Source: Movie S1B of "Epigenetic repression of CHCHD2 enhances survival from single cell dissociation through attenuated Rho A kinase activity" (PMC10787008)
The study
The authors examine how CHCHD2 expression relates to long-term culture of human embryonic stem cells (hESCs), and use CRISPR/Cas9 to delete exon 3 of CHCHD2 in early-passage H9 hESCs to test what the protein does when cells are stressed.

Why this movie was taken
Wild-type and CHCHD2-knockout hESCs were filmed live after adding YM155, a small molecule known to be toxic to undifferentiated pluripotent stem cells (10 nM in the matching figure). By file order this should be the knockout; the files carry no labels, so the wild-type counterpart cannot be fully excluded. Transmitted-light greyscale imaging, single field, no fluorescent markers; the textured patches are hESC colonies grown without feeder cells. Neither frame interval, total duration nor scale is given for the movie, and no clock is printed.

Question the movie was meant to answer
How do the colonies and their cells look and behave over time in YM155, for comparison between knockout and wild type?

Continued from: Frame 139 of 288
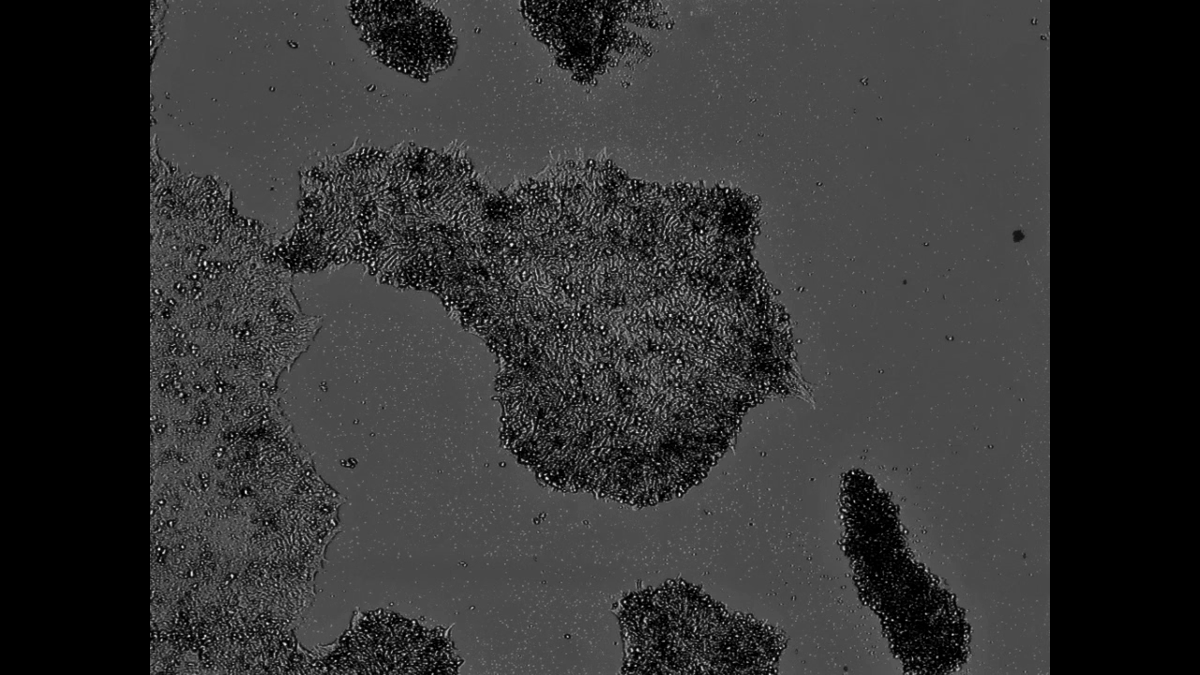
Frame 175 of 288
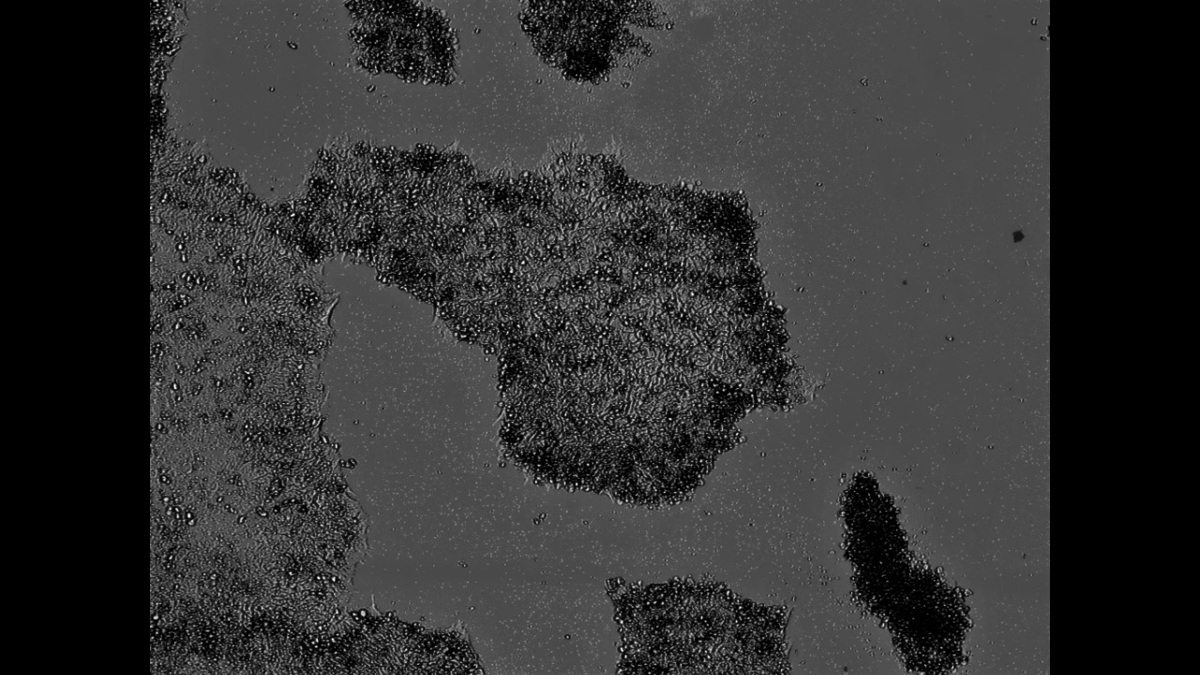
The side colony is still spreading in YM155 and knitting its neighbours into one sheet. Its cells steadily filled the concave margin, leaving the old pointed tip as a short process almost overtaken by the edge, and they filled the notch above the lower colony. The neck to the bridged colony broadened, as expected if its junctions bear load. The margin entering at the field's edge has widened into a strip, dense where it meets the side colony, so that sheet too is expanding.

Compaction is partly reversible. The left upper colony loosened from a dense oval into a flatter, cornered patch, and the lower middle colony regained corners and spiky processes. Their cells probably rebuilt integrin adhesions, so the earlier loss of fringe need not have meant dying cells. The tall lower colony stays compact.

The large colony's lower rim remains beaded. Its corner fan has not let go: it has frayed from a few straight processes into a broader, ragged sheet that reaches slightly further onto open dish, probably because its cells keep adding adhesions there. Dense clusters of rounded cells in the colony's interior have shifted but cover about the same share of it, so crowding or gradual death may be going on, but no wave of killing is visible.

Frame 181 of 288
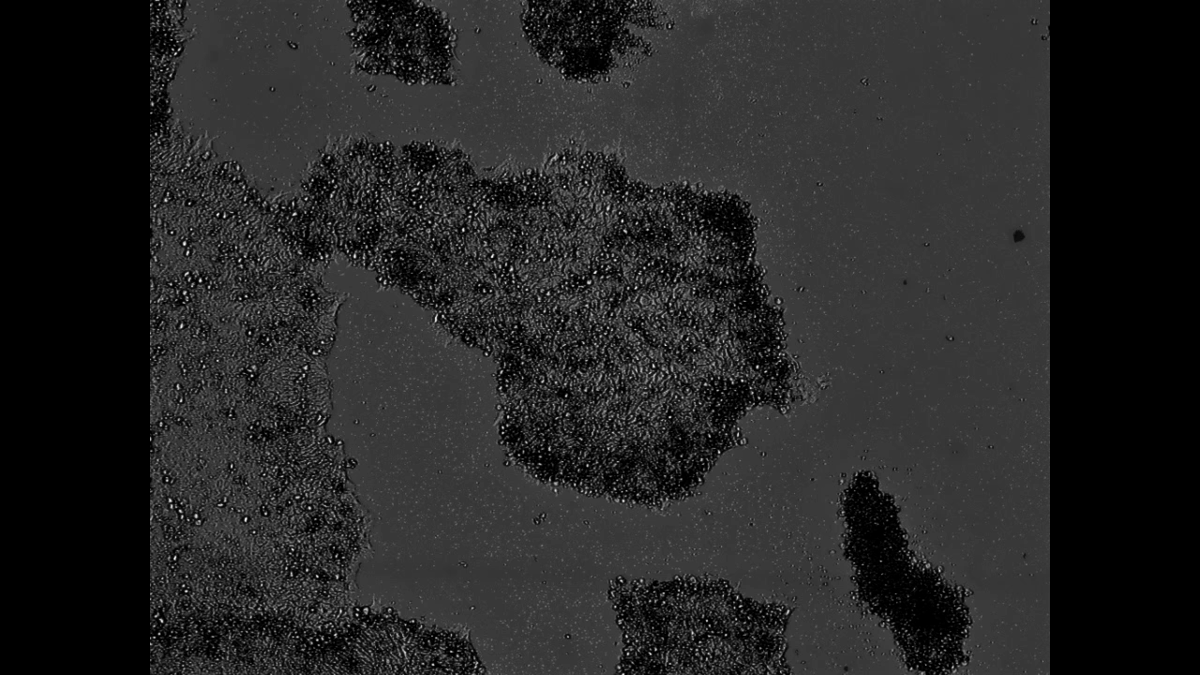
The colonies are nearly in balance over this short interval, with only local shifts at their edges. The side colony keeps creeping forward: its cells have edged out around the old pointed tip, and the neck to the bridged colony still holds, so adhesion and junctions are still working in YM155.

At the large colony's lower corner, the thin fan stays spread on the dish, with a small forked tuft at its outer end, while the dense, rounded cells behind it sit slightly further back. The fan is probably flattened cells or processes whose integrin attachments resist the pull of the contracting rim.

The tall lower colony is unchanged, so its compaction appears to have settled for now. The display darkened at this step, which makes the sheets look denser and round bodies stand out more, so there is no evidence of accelerating death.

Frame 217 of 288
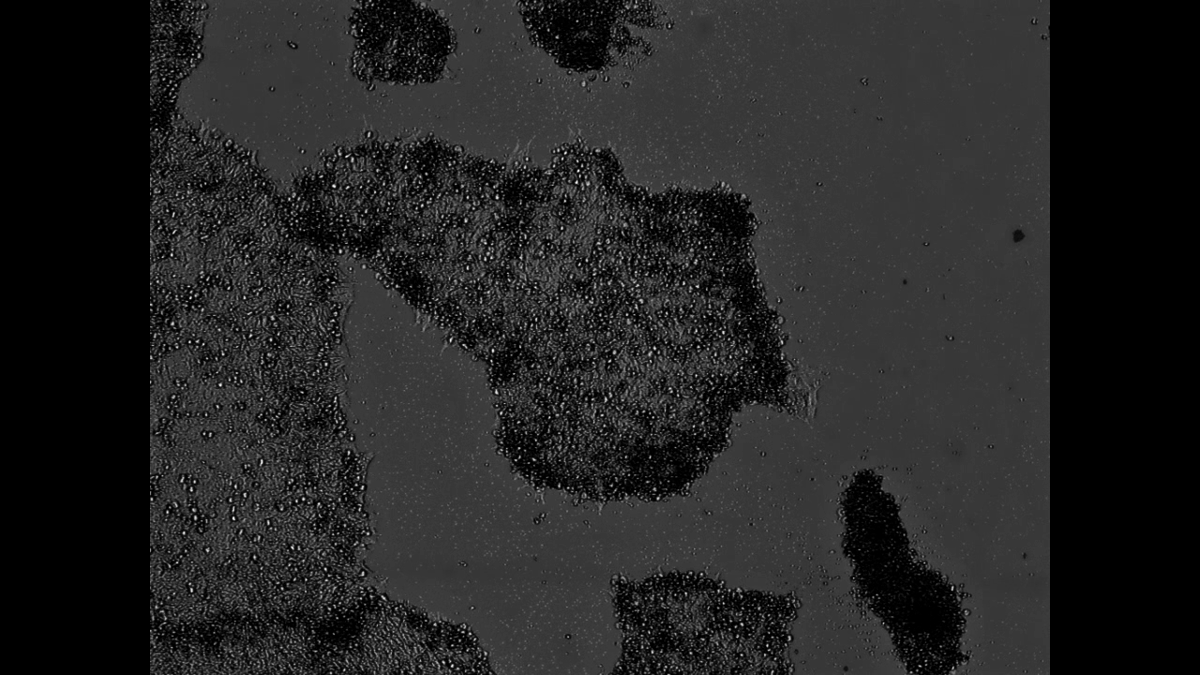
The side colony is still spreading in YM155, but more of its cells now appear as rounded bodies. Its margin has gradually absorbed the old pointed tip, and cells have narrowed the upper end of the gap below the neck to the bridged colony, so adhesion and junctions still support growth of the joined sheet. Bright round bodies and dense clusters now dot areas of this sheet that were smoother. In the large colony, dense clusters have spread across more of the interior, from about a quarter to nearly two fifths of its centre, without a matching rise in separate bright bodies. The exposure is the same at both ends, so this is a real change. Slow apoptosis with extrusion would fit, as would mitotic rounding or crowding; the surrounding cells remain continuous, so loss is not outpacing closure.

Compaction has resumed in the left upper colony, which has lost its lower corner and become denser, so its earlier flattening was temporary. Its neighbour's lower end has also drawn up. The large colony's lower end has changed shape more than size: its lowest point and one flank pulled in while the other flank pushed out, and its corner fan has broadened, supporting the reading that flattened cells or processes anchor that corner against rim tension. The edge colony and lower middle colony have spread slightly, so contraction is still local.

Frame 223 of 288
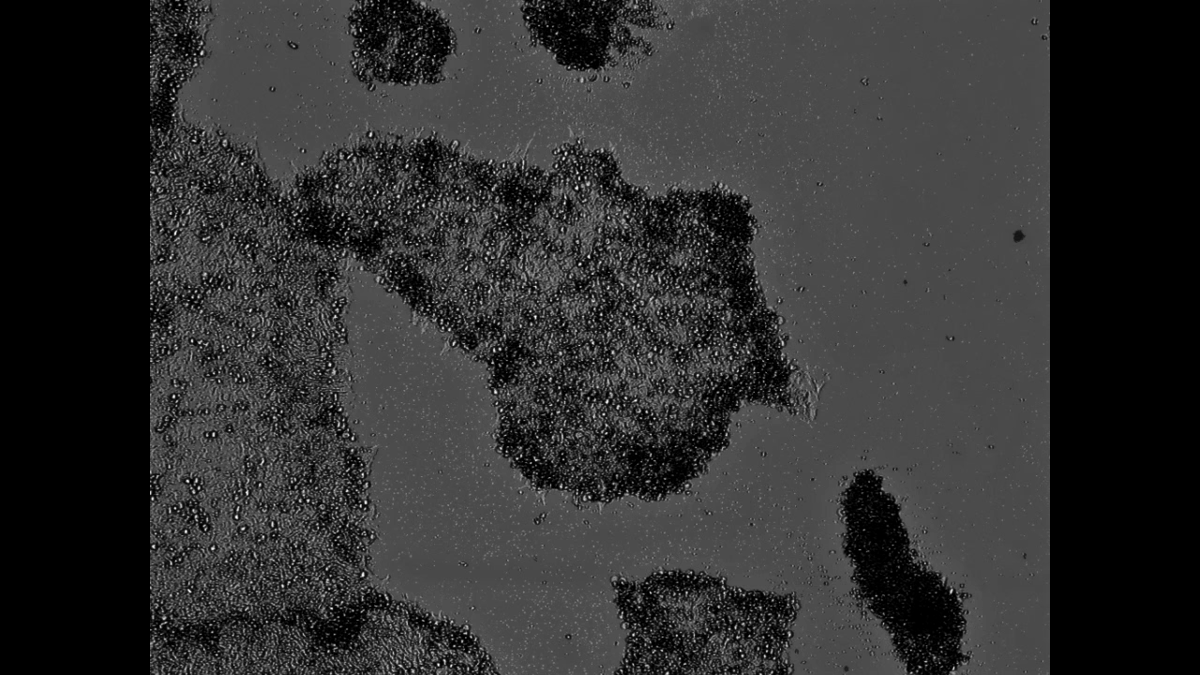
The cells kept their adhesions and made only small edge movements over this short interval. At the large colony's anchored corner, the flattened fan has pushed a fine forked process a little further onto open dish, while the dense rim behind it stays put. Retraction fibres left by a withdrawing rim would not lengthen outward, so at least part of this fan is probably actively protruding cells making new integrin contacts, not just a passive anchor. The side colony and the colony fused below it have also crept forward slightly, and the neck to the bridged colony holds.

The tall lower colony remains compact and keeps its shape. Bright round bodies stand out less in the side colony than before, but the exposure brightened at the same step, so this is not evidence that they were lost or cleared. Dense clusters cover about the same area as before. There is still no sign of accelerating death in YM155.

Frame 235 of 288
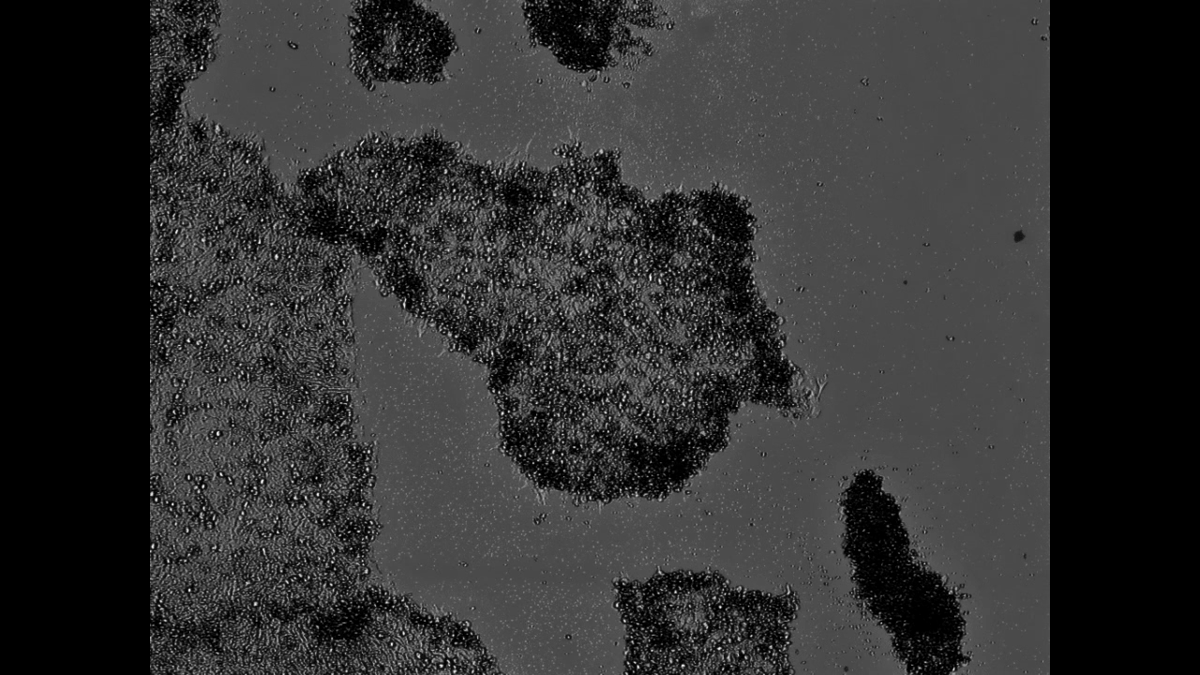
The side colony's cells are still advancing in YM155, and they move as a connected front. Along the gap beneath the neck, its margin crept forward steadily, with a thin rim of flattened cells ahead of the rounded ones. The gap's apex also narrowed, probably because cells on either side add new integrin contacts and then junctions. The edge colony spread in the same way, and the left upper colony put out small corner tips, so its renewed compaction has paused.

At the large colony's anchored corner, dense cells have moved out over the base of the fan while its far tips hardly shifted. The fan therefore seems to act as a foothold that cells behind can follow, which fits active protrusion. Elsewhere this colony gave ground: the lobe on its upper margin shrank and notched, and its lower flank drew in slightly.

Round bodies remain scattered without a clear rise, and the tall lower colony is unchanged. Any killing is still slow enough for the sheets to stay closed.

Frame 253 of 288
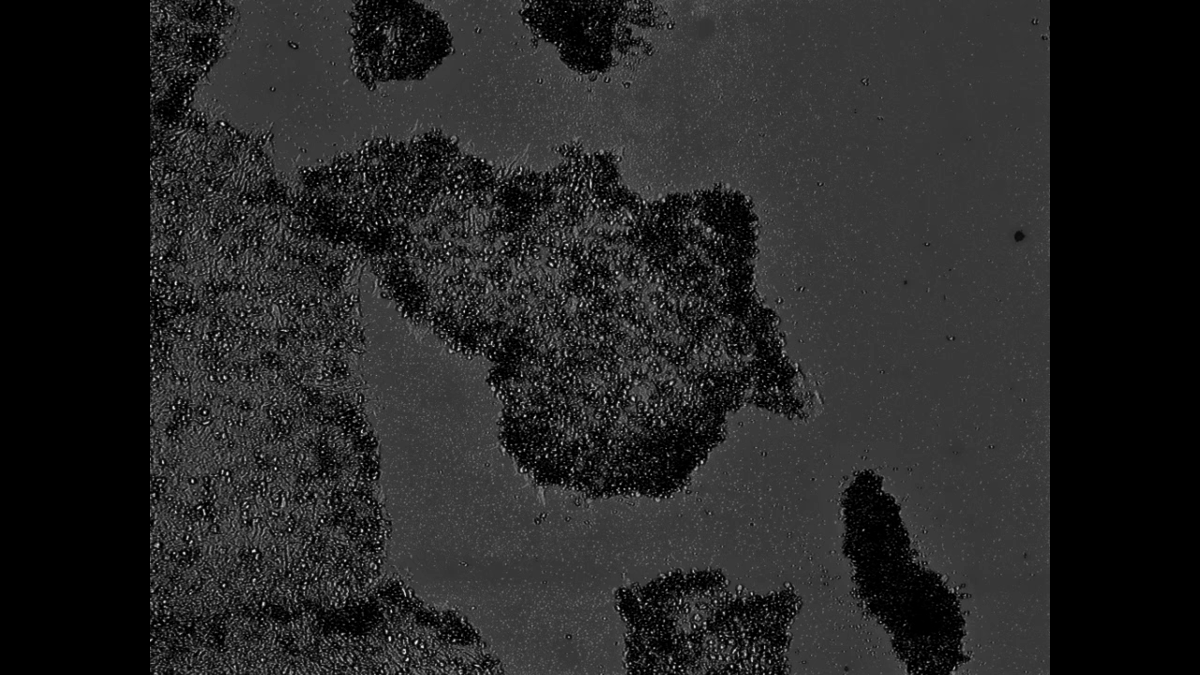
The side colony's cells are still closing the gap beneath the neck in YM155, their margin advancing steadily along most of its length while the apex drops slightly, as expected if cells on both sides spread and then join. The edge colony has advanced too, partly filling the notch between it and the side colony. This sustained, coordinated spreading needs working integrin adhesions and probably intact junctions.

The large colony is rearranging within a nearly fixed outline. Dense, rounded cells along its lower rim have broadened into a more continuous band, even between similarly exposed frames, while the rim drew in slightly. Crowding under rim tension would explain this, with dying cells gathering there as an alternative. At the anchored corner, the fan holds about the same reach while dense cells sit over its base, so its protrusion has stalled.

In the lower middle colony, dense cells have drawn back around a pale patch holding a few round cells. The patch is probably flattened cells left between contracting clusters, though it is too small to exclude bare dish where cells were lost. The left upper colony has rounded off one lower corner but kept a spike at the other. The tall lower colony is unchanged, and no sheet has detached.

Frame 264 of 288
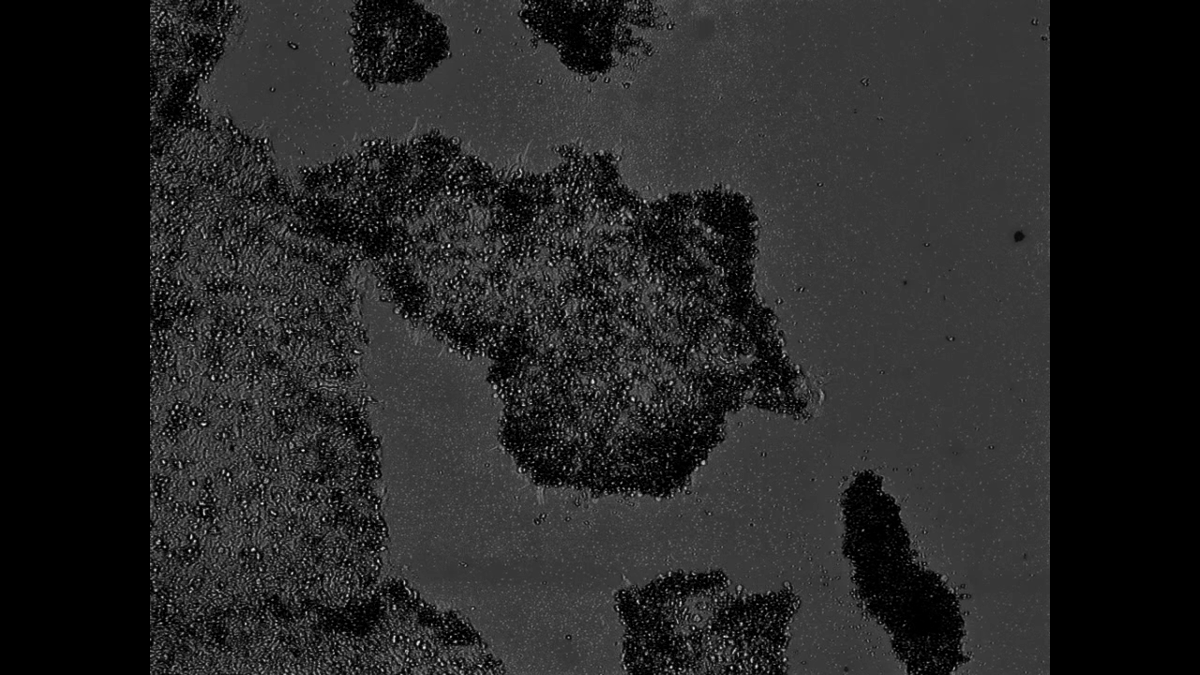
The side colony is still spreading slowly in YM155, led by flattened cells at its edge. Pale, thin cell sheets occupy both sides of the neck to the bridged colony: in the gap's apex below and the notch above. The dense, rounded cells behind them have barely moved. Thin lamellae pushed by actin growth and held by new integrin contacts would explain this, with followers filling in later, as they did when the neck first formed. The edge colony has also advanced, further filling its notch with the side colony.

The large colony keeps its outline. A fine process on its upper margin has lengthened onto open dish, while its corner fan shows little net movement, so protrusion continues locally. The left upper colony has drawn in its side margin slightly, but the tall lower colony is unchanged.

Round bodies show no clear rise. The sheets stay closed, so any cell loss remains slow, though transmitted light cannot exclude Bax activation or other early stress.

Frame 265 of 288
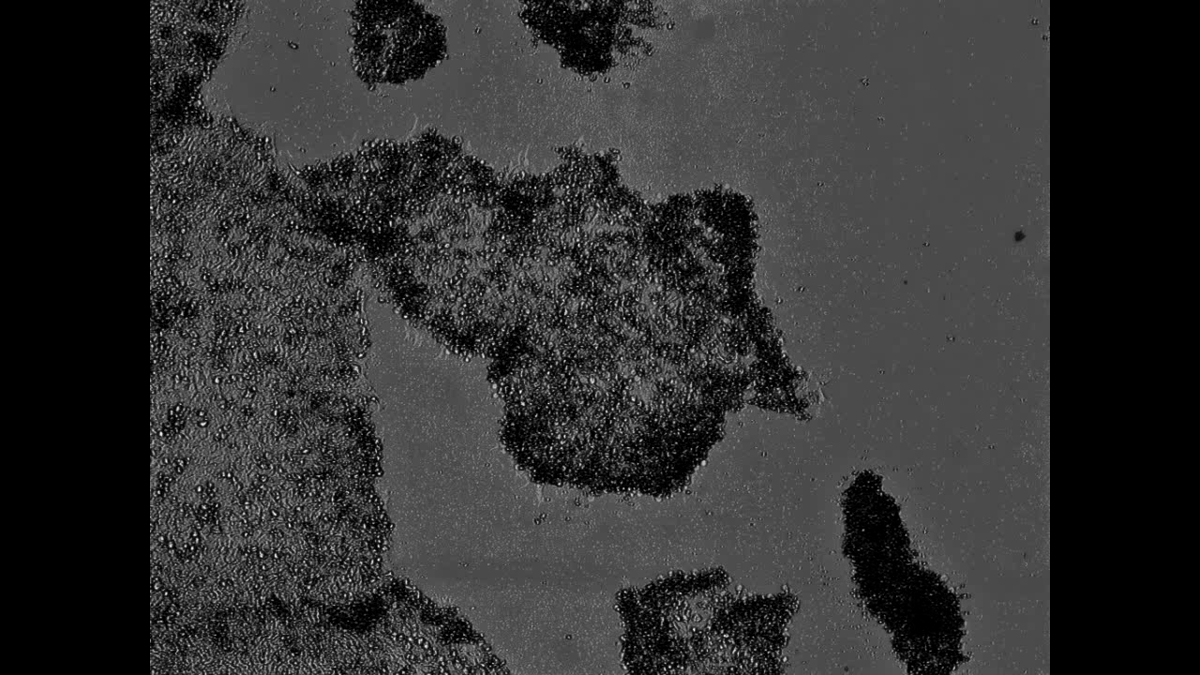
The side colony's cells have taken another small step forward in YM155, and nothing else has moved far. Their margin pushed slightly onto open dish just above the notch with the edge colony, whose own free edge also crept out, so the joined sheet is still gaining ground through working adhesions.

At the large colony's anchored corner, the fan reaches about as far as before, but its smooth, curved front has broken into finer streaks while the dense cells behind stay put. A lamella that ruffles or partly withdraws between adhesions would look like this. That fits the fan being active but stalled, though the brighter exposure may change how such thin structures appear.

The left upper colony's side margin has drawn in marginally, continuing its slow compaction, and the tall lower colony is unchanged. No cells visibly detach and no sheet opens, so this step adds no evidence of faster killing.

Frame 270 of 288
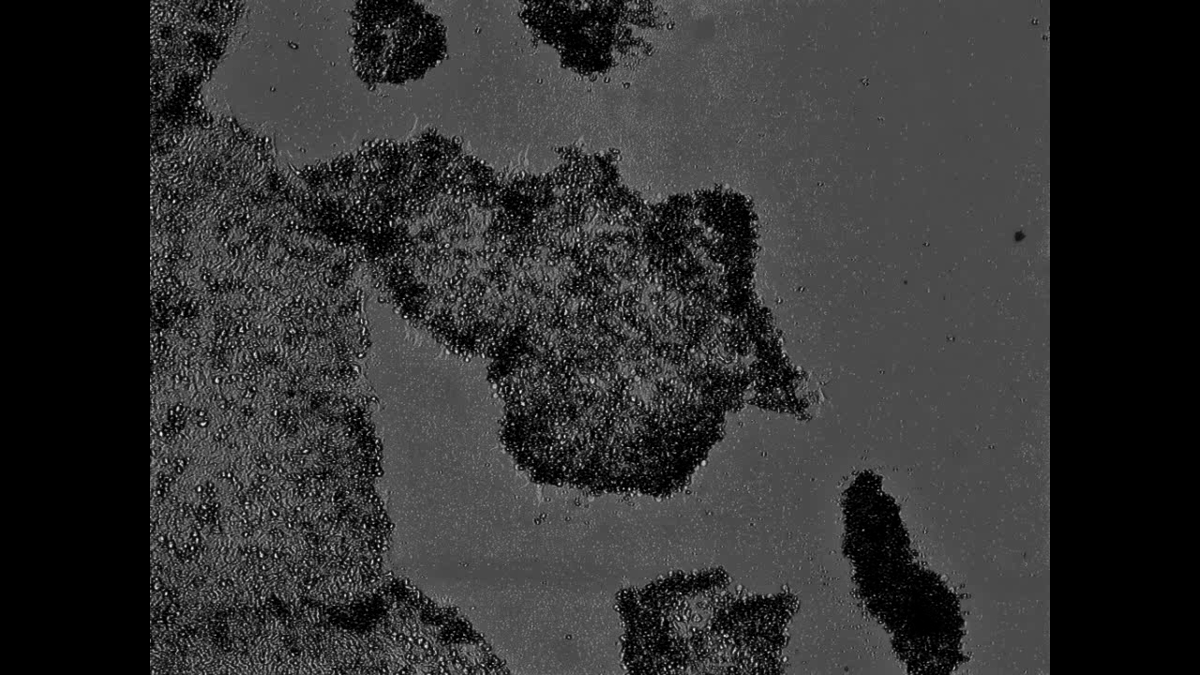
The cells show no visible change over this interval. Even their most labile structures are fixed: the streaked fan at the large colony's anchored corner, the thin lamellae on both sides of the neck, and the individual rounded cells within the sheets all keep their shape and place. Living cells that were ruffling and creeping forward just before would hardly all stop together, and dying cells would bleb or loosen. A single exposure is therefore probably being held here, as at the start of the movie, with little or no real time passing.

This pause is not evidence that the side colony has stopped spreading, or that the cells are resisting YM155. It also suggests that the small advance in the last note took a whole sampling interval and was not a sudden jump. The sheets were closed and attached at this time point, but Bax activation or DNA damage would remain invisible.

